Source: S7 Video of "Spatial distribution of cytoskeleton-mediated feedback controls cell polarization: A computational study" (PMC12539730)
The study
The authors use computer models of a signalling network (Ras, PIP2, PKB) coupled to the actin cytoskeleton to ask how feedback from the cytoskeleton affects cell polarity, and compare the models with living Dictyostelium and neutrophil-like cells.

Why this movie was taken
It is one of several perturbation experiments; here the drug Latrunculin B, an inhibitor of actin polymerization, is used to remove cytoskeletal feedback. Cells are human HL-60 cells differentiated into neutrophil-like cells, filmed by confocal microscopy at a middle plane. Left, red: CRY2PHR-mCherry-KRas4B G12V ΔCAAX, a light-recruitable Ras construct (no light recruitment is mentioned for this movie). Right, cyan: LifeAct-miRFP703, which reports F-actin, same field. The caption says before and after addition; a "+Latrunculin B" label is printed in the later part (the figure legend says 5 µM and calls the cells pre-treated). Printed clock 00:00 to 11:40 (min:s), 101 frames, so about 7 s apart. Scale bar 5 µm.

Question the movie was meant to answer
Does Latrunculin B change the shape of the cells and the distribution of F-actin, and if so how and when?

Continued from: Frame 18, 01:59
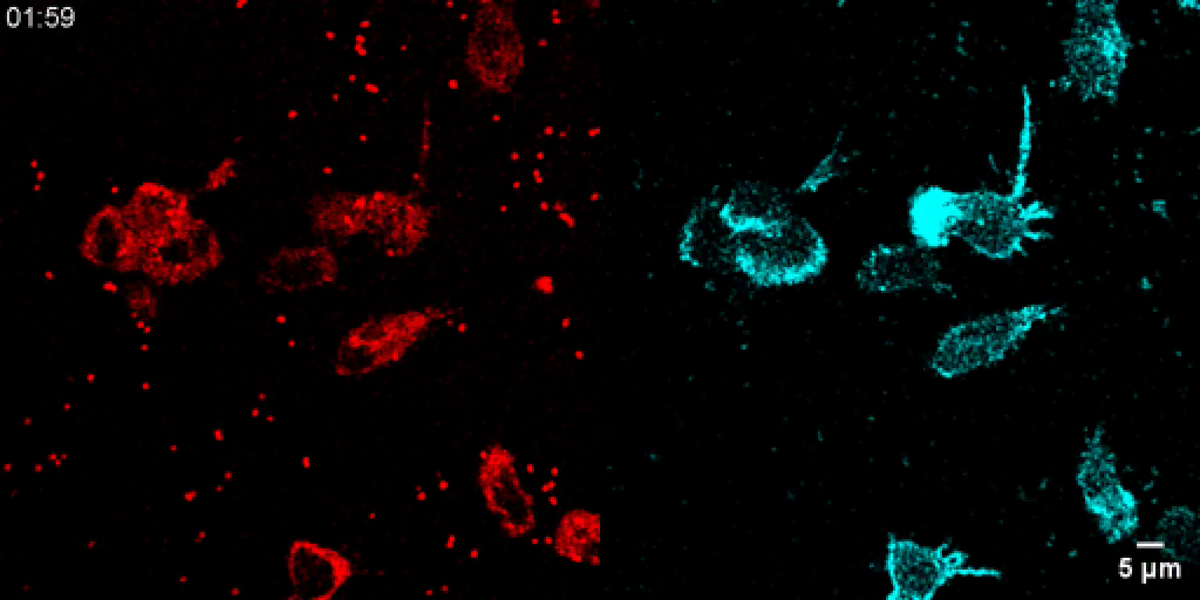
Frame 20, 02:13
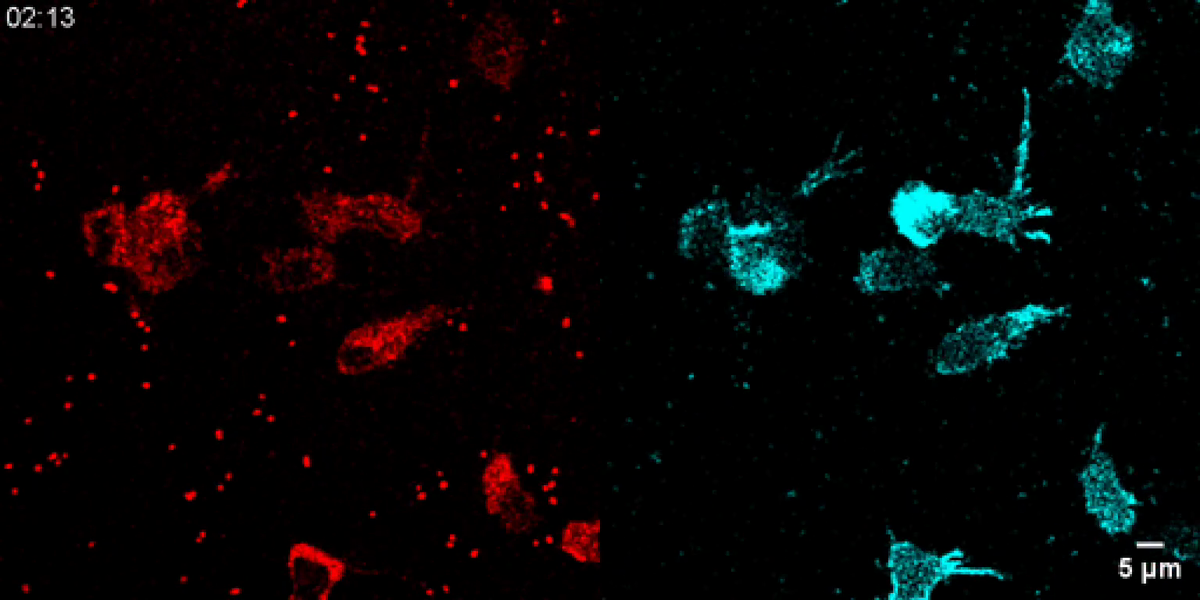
The dominant front is still assembling actin, so Latrunculin is not evident, and no drug label has appeared. The second cell down on the right advances its F-actin lobe another 3 µm or so and broadens it, while its body narrows and its retraction fibres stay attached behind. Cytoplasm is probably being drawn forward faster than the adhesive rear can detach.

In the cluster, the lower cell loses the front it was building. Its long F-actin rim first breaks up, then only a compact patch remains on the lower side, and the edge that had been advancing withdraws by several micrometres. A dip of the section, suggested by the dimmer Ras construct and lost nuclear shadow, may exaggerate this by leaving an overhanging edge out of view. The contact band persists, now shorter.

The tapered cell shifts F-actin toward its narrow tail and one flank. This may be rear cortex contracting, or an early reversal of polarity; the tail has not advanced enough to tell.

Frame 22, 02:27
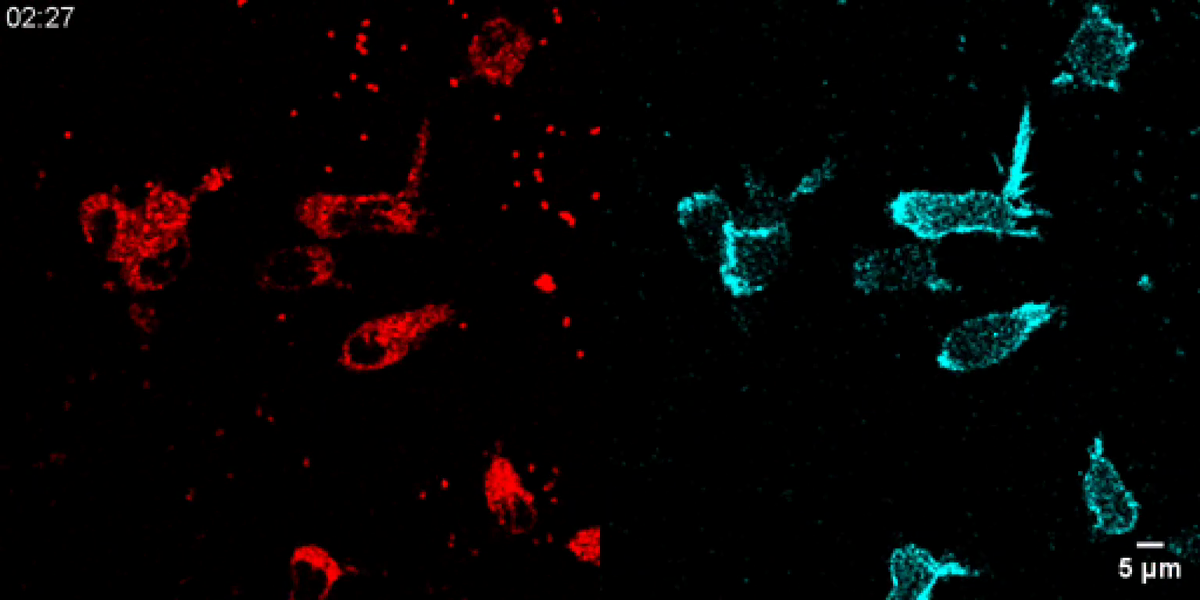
These cells keep a filamentous cortex, but the strongest front has reached its turning point. The second cell down on the right gains another 1.5 µm by 02:20, then gives back over 1 µm by 02:27, as its dense F-actin lobe shrinks to a brighter rim at the tip. Its waist disappears, leaving a straight-sided body outlined by F-actin, as if assembly has slackened. The section also rises, sharpening nuclear shadows, so some of the lobe's loss is probably focus. F-actin-lined flanks, persistent retraction fibres and no printed label argue against Latrunculin.

In the cluster, assembly starts somewhere new: the leftmost cell gathers an F-actin cap on its outer side, which moves out about 3 µm in 14 s, away from its neighbours. The lower cell's patch resolves into an L-shaped line along its neighbours and a dense corner, so the compact patch at 02:13 was probably largely underside cortex.

The long tether thickens and contains more Ras construct, while its visible tip shortens by about 3 µm; its anchor may have released, or simply left the section. The tapered cell packs F-actin into its narrow end, which blunts without advancing, and gains a small spot at the broad end. This favours rear contraction over reversed polarity.

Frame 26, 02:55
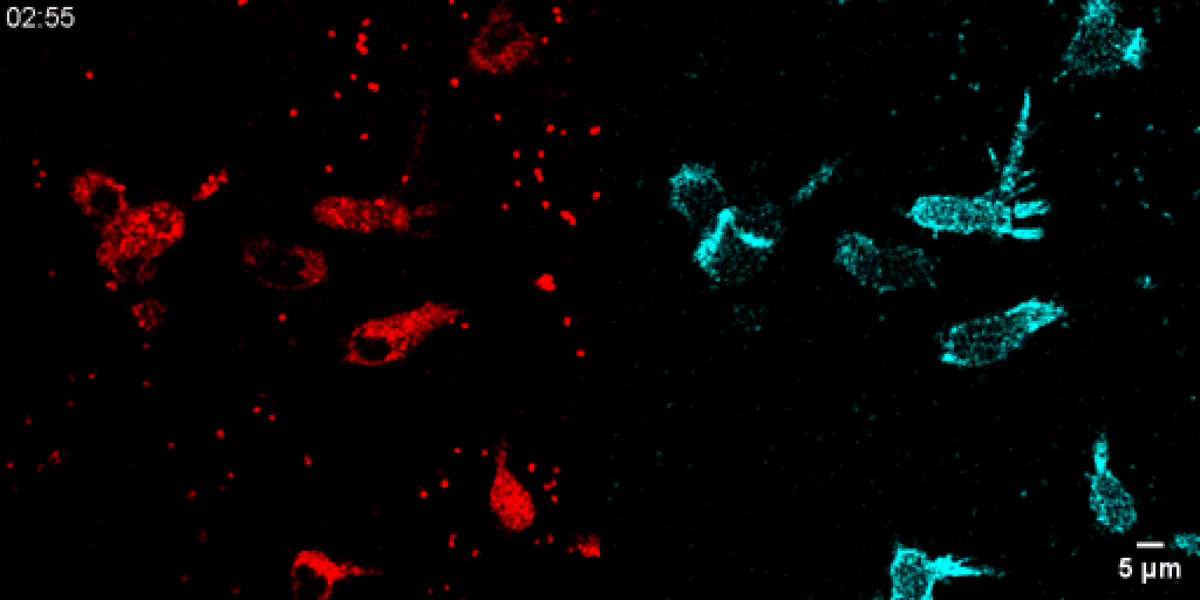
These cells are still assembling actin in new places even as the strongest front collapses, so there is no sign of general Latrunculin action, and no label yet. The second cell down on the right loses its bright front rim within 7 s; the front then narrows and recedes steadily, by about 4 µm at 02:55 (roughly 0.14 µm/s). F-actin spreads more evenly over the body, while fibres still hold the rear. Front assembly has probably stopped, letting cortical tension pull the tip back.

Neighbours do the reverse. In the cluster, the leftmost cell brightens its F-actin cap by 02:41 and draws out another 4 µm or so, pulling away from the others. The dim cell below pushes out a lobe about 3 µm that holds more LifeAct than the rest of that cell, as the spot at its opposite end disappears. The topmost cell gathers F-actin into a bulge on its right side, a probable new front.

The long tether's tip is back near its earlier position, so the shortening at 02:27 was focus, not anchor release. The cluster's contact F-actin persists but opens from an L into a V as the leftmost cell moves off. The tapered cell barely moves and stays undecided.

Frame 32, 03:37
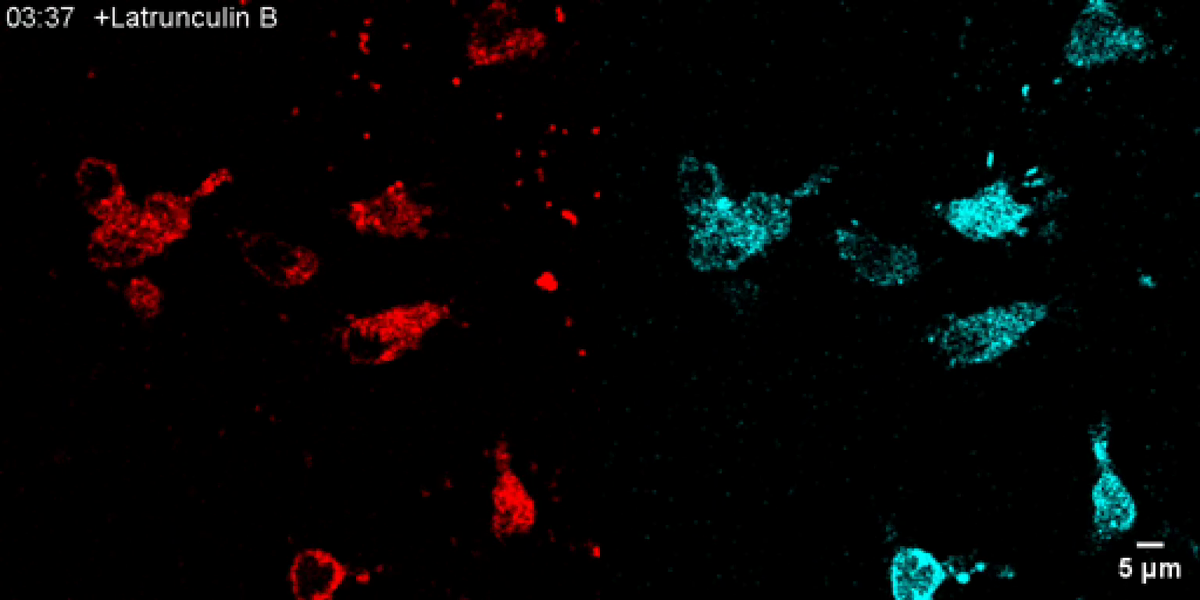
Latrunculin B is now probably dismantling the actin network. The label appears at 03:16, yet organized F-actin survives until 03:23: the cluster keeps its contact bands, the dim and topmost cells keep F-actin-rich ends, and the tapered cell builds a dense lobe at its original broad front, settling its undecided polarity. By 03:30 these are breaking up, and by 03:37 LifeAct is diffuse; in the cluster the brightest signal falls from about five times the median to two and a half. That is expected if filaments lose their monomer supply while turnover continues, releasing LifeAct into the cytoplasm. The section rises at 03:37, but focus alone fits poorly: at similarly high sections, 01:17 and 02:27, LifeAct formed sharp rims.

Shape follows at once in the bottom cell: its angular body becomes nearly round between 03:30 and 03:37, while its process breaks into beads, probably as membrane tension outlasts the actin core. Its brighter LifeAct flank may be remaining cortex or merely cytoplasm squeezed round the nucleus.

The second cell down on the right becomes compact, but it was already shrinking. Its front had receded about 8 µm from 02:27 to 03:23, before visible F-actin loss, and recedes about 3 µm more by 03:37. The drug may have hastened this retraction but did not start it visibly.

Loss is uneven: the lower-right cell still holds F-actin in its narrow process, perhaps a more stable bundle.

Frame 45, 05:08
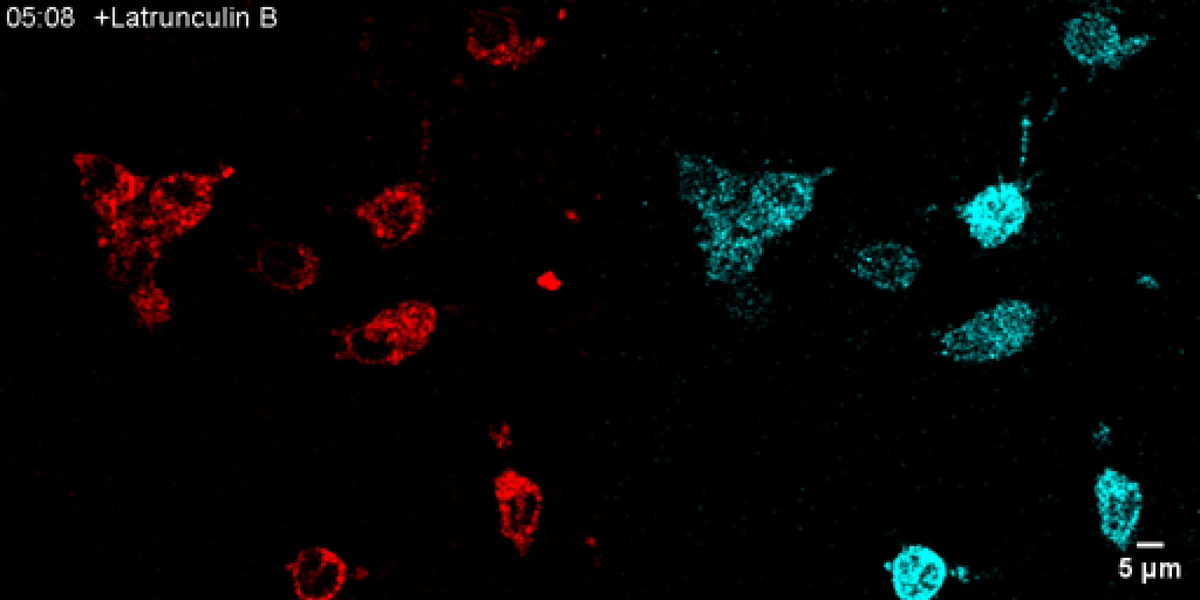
The cells have stopped building fronts. For 90 s no dense LifeAct edge keeps advancing, whereas before the drug one could move 4 µm in 14 s. LifeAct now stays diffuse in the cluster, the tapered cell and the dim cell, persisting through a focus rise by 05:08 that reveals nuclear shadows but no sharp F-actin rims. This strengthens the case for filament loss under Latrunculin.

Shape relaxes more slowly and incompletely. The dim cell withdraws its narrow end by about 03:51, and the cluster's long process shortens to a point. The topmost cell rounds, leaving a knob where its last front had been. The lower-right cell's process thins until only a remnant is visible, so its F-actin bundle was only temporarily resistant. The second cell down on the right briefly shows a pointed extension along its former front path at 04:47-04:54, when the section dips; it is gone by 05:01, so it is more likely membrane left near the substrate than a new front. The tapered cell stays elongated, perhaps held by adhesion.

The long tether reappears at 03:51, so its fading at 03:09 was focus, and it is soon beaded. By about 04:33 a second beaded strand joins it, leading toward the topmost cell. The two cells touched at the start, so the strands are probably membrane drawn out as they parted.

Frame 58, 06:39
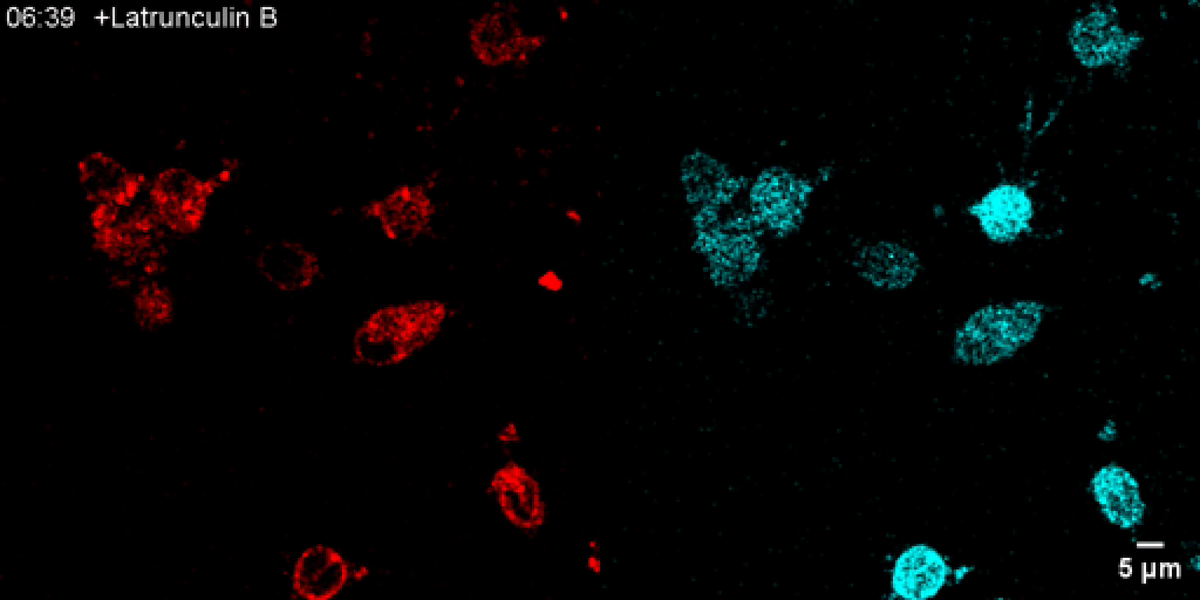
With their filament network largely gone, the cells now relax into rounded, separate bodies. No new front forms, and LifeAct stays diffuse without sharp rims; even in the two brightest cells, where some signal is saturated, no dense rim or cap stands out, though weak cortex could be hidden. The tapered cell draws in its former front end by about 3 µm over 80 s, while its cytoplasm-filled tail hardly moves, so it becomes a shorter spindle. The lower-right cell loses its remaining point by about 05:50, and the dim cell becomes a plain oval. This slow smoothing fits adhesion sites letting go while membrane tension, perhaps with residual contractility, shrinks unsupported extensions.

In the cluster, the cells round individually and a gap dark in both channels opens between them by about 05:57. Contacts probably weaken once F-actin no longer supports them.

The second cell down on the right stays compact even as its nuclear shadow fades and fibres return to view, so its rounding was not just focus. Its fibres remain as discontinuous strands, probably membrane still attached to the substrate.

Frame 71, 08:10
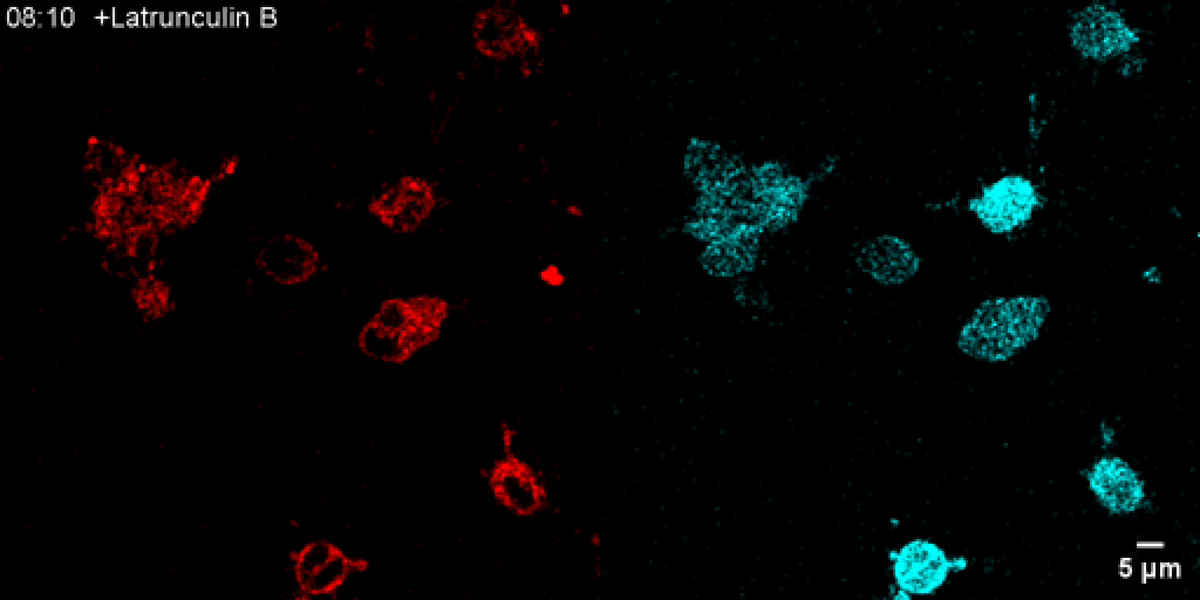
Without filament assembly, the cells keep passively relaxing and start nothing new. LifeAct stays even, with no rims or advancing fronts, although nuclear shadows in the Ras construct are clear by 08:10. LifeAct is also present over these nuclear areas, at roughly two thirds to four fifths of its cytoplasmic level. A small, unbound probe can probably pass nuclear pores while the larger Ras construct stays out, but the tapered cell's ratio was only slightly lower before the drug, so this is weak evidence of filament loss. The tapered cell slowly becomes a broader oval as its pointed end blunts, mostly from about 07:42, so some of its asymmetry outlasts front activity by minutes. Its shadow now shows two lobes, as expected for the segmented nucleus of a neutrophil-like cell.

The lower-right cell's process remnant is joined to the body by a thin stalk visible with the Ras construct, so it has not separated. The cluster's gap closes by about 07:20, so it did not show lasting loss of contact; the cells may have sagged together, or the section shifted.

The second cell down on the right shows a beaded strand on its left that comes and goes. It lies along the path of the front that withdrew, so it is probably membrane left attached there rather than renewed protrusion. The bottom cell's small knobs could be process remnants or blebs.

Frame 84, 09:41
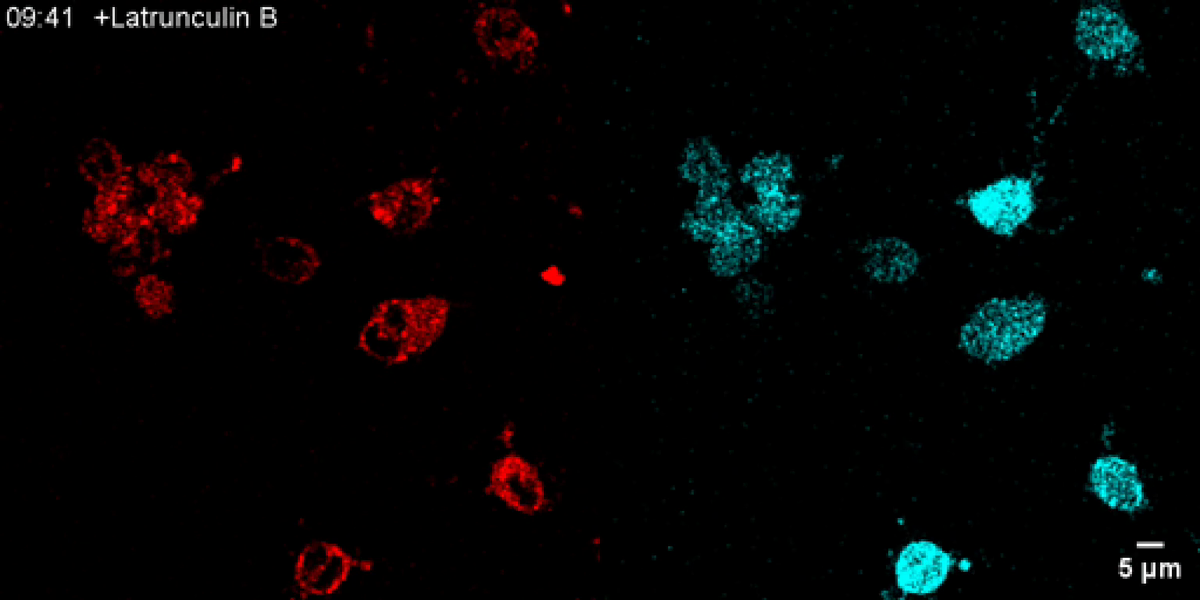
The cells still assemble no fronts, and the remaining change is mostly passive rounding. LifeAct stays diffuse, with no sharp rims or dense caps, even in the brightest cells as far as saturation allows.

The cluster changes most. Its merged outline begins to divide by about 08:24, and by 08:38 a gap dark in both channels opens between the cells, lasting to 09:41. The closed gap at 08:10 was therefore brief or a section effect, and my 06:39 reading of weakening contacts regains support. The cells still touch in places, so adhesion is not wholly lost. The right-hand cell also begins to pinch: from about 09:27 a notch forms, and by 09:41 it separates a lobe holding the nucleus from a lobe dense in Ras construct without one. This is one cell changing shape, probably because a membrane without a cortex cannot hold an even contour, perhaps helped by residual contraction. The cluster's side process fades near the body while its tip stays put, consistent with an adhered remnant.

The tapered cell keeps rounding slowly, its length falling from about 1.65 to 1.5 times its width. The second cell down on the right looks more angular by 09:41, but its nuclear shadow weakens, so a lower section crossing attached edges is likelier than renewed protrusion.

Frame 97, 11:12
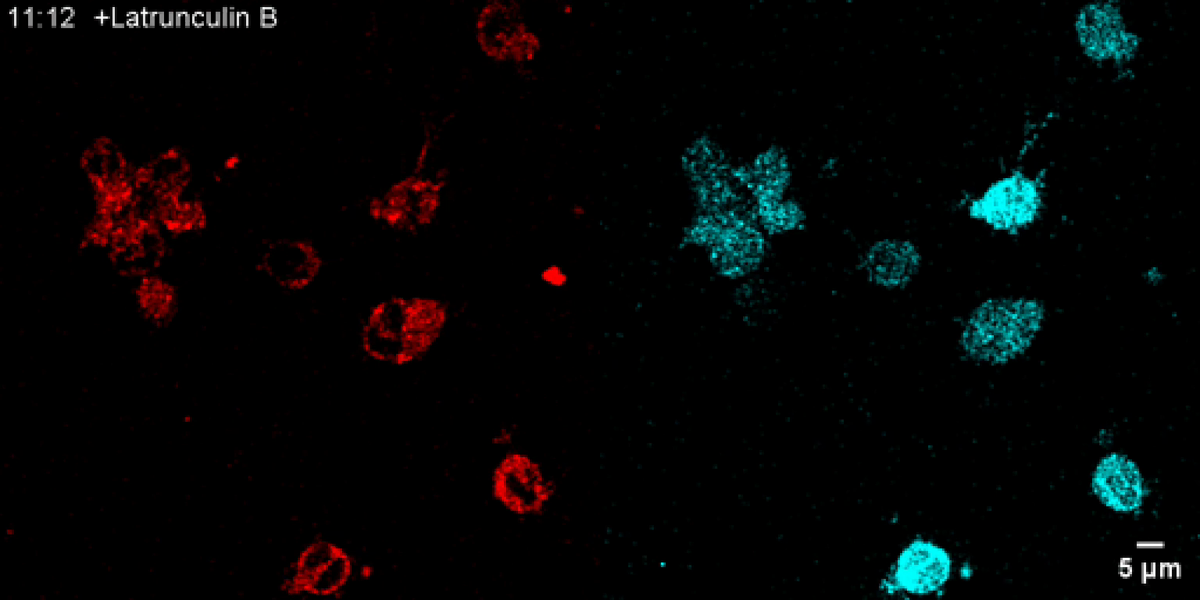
The cells stay largely rounded without rebuilding an actin network, but one in the cluster goes on changing shape. Its notch deepens from about 10:09, and by 10:37 a narrow neck joins its nuclear lobe to a round lobe full of Ras construct. The neck lasts to 11:12 without an F-actin ring on it, so this looks like lobulation of a poorly supported cell, not division. Residual contractility or blebbing could drive it; neither is reported here.

LifeAct stays diffuse elsewhere, with no sharp rims or advancing caps. The tapered cell rounds only slightly, so its remaining asymmetry is probably held by adhesion or the nucleus rather than by front assembly. The dim cell is nearly round, and the lower-right cell's process remnant fades.

The second cell down on the right shows a clearer strand at its upper edge from about 10:09, containing Ras construct as well by 10:44. It follows the beaded strands that run toward the topmost cell, so it is probably a membrane tether coming into the section, not a new filopodium. The cell's blunt left point and the bottom cell's lower-left knob also grow more distinct, but both could be remnants or small blebs.

The cluster's gap narrows at 10:30, reopens, then narrows again by 11:12, so the cells probably shift loosely against one another, with some effect of section height.

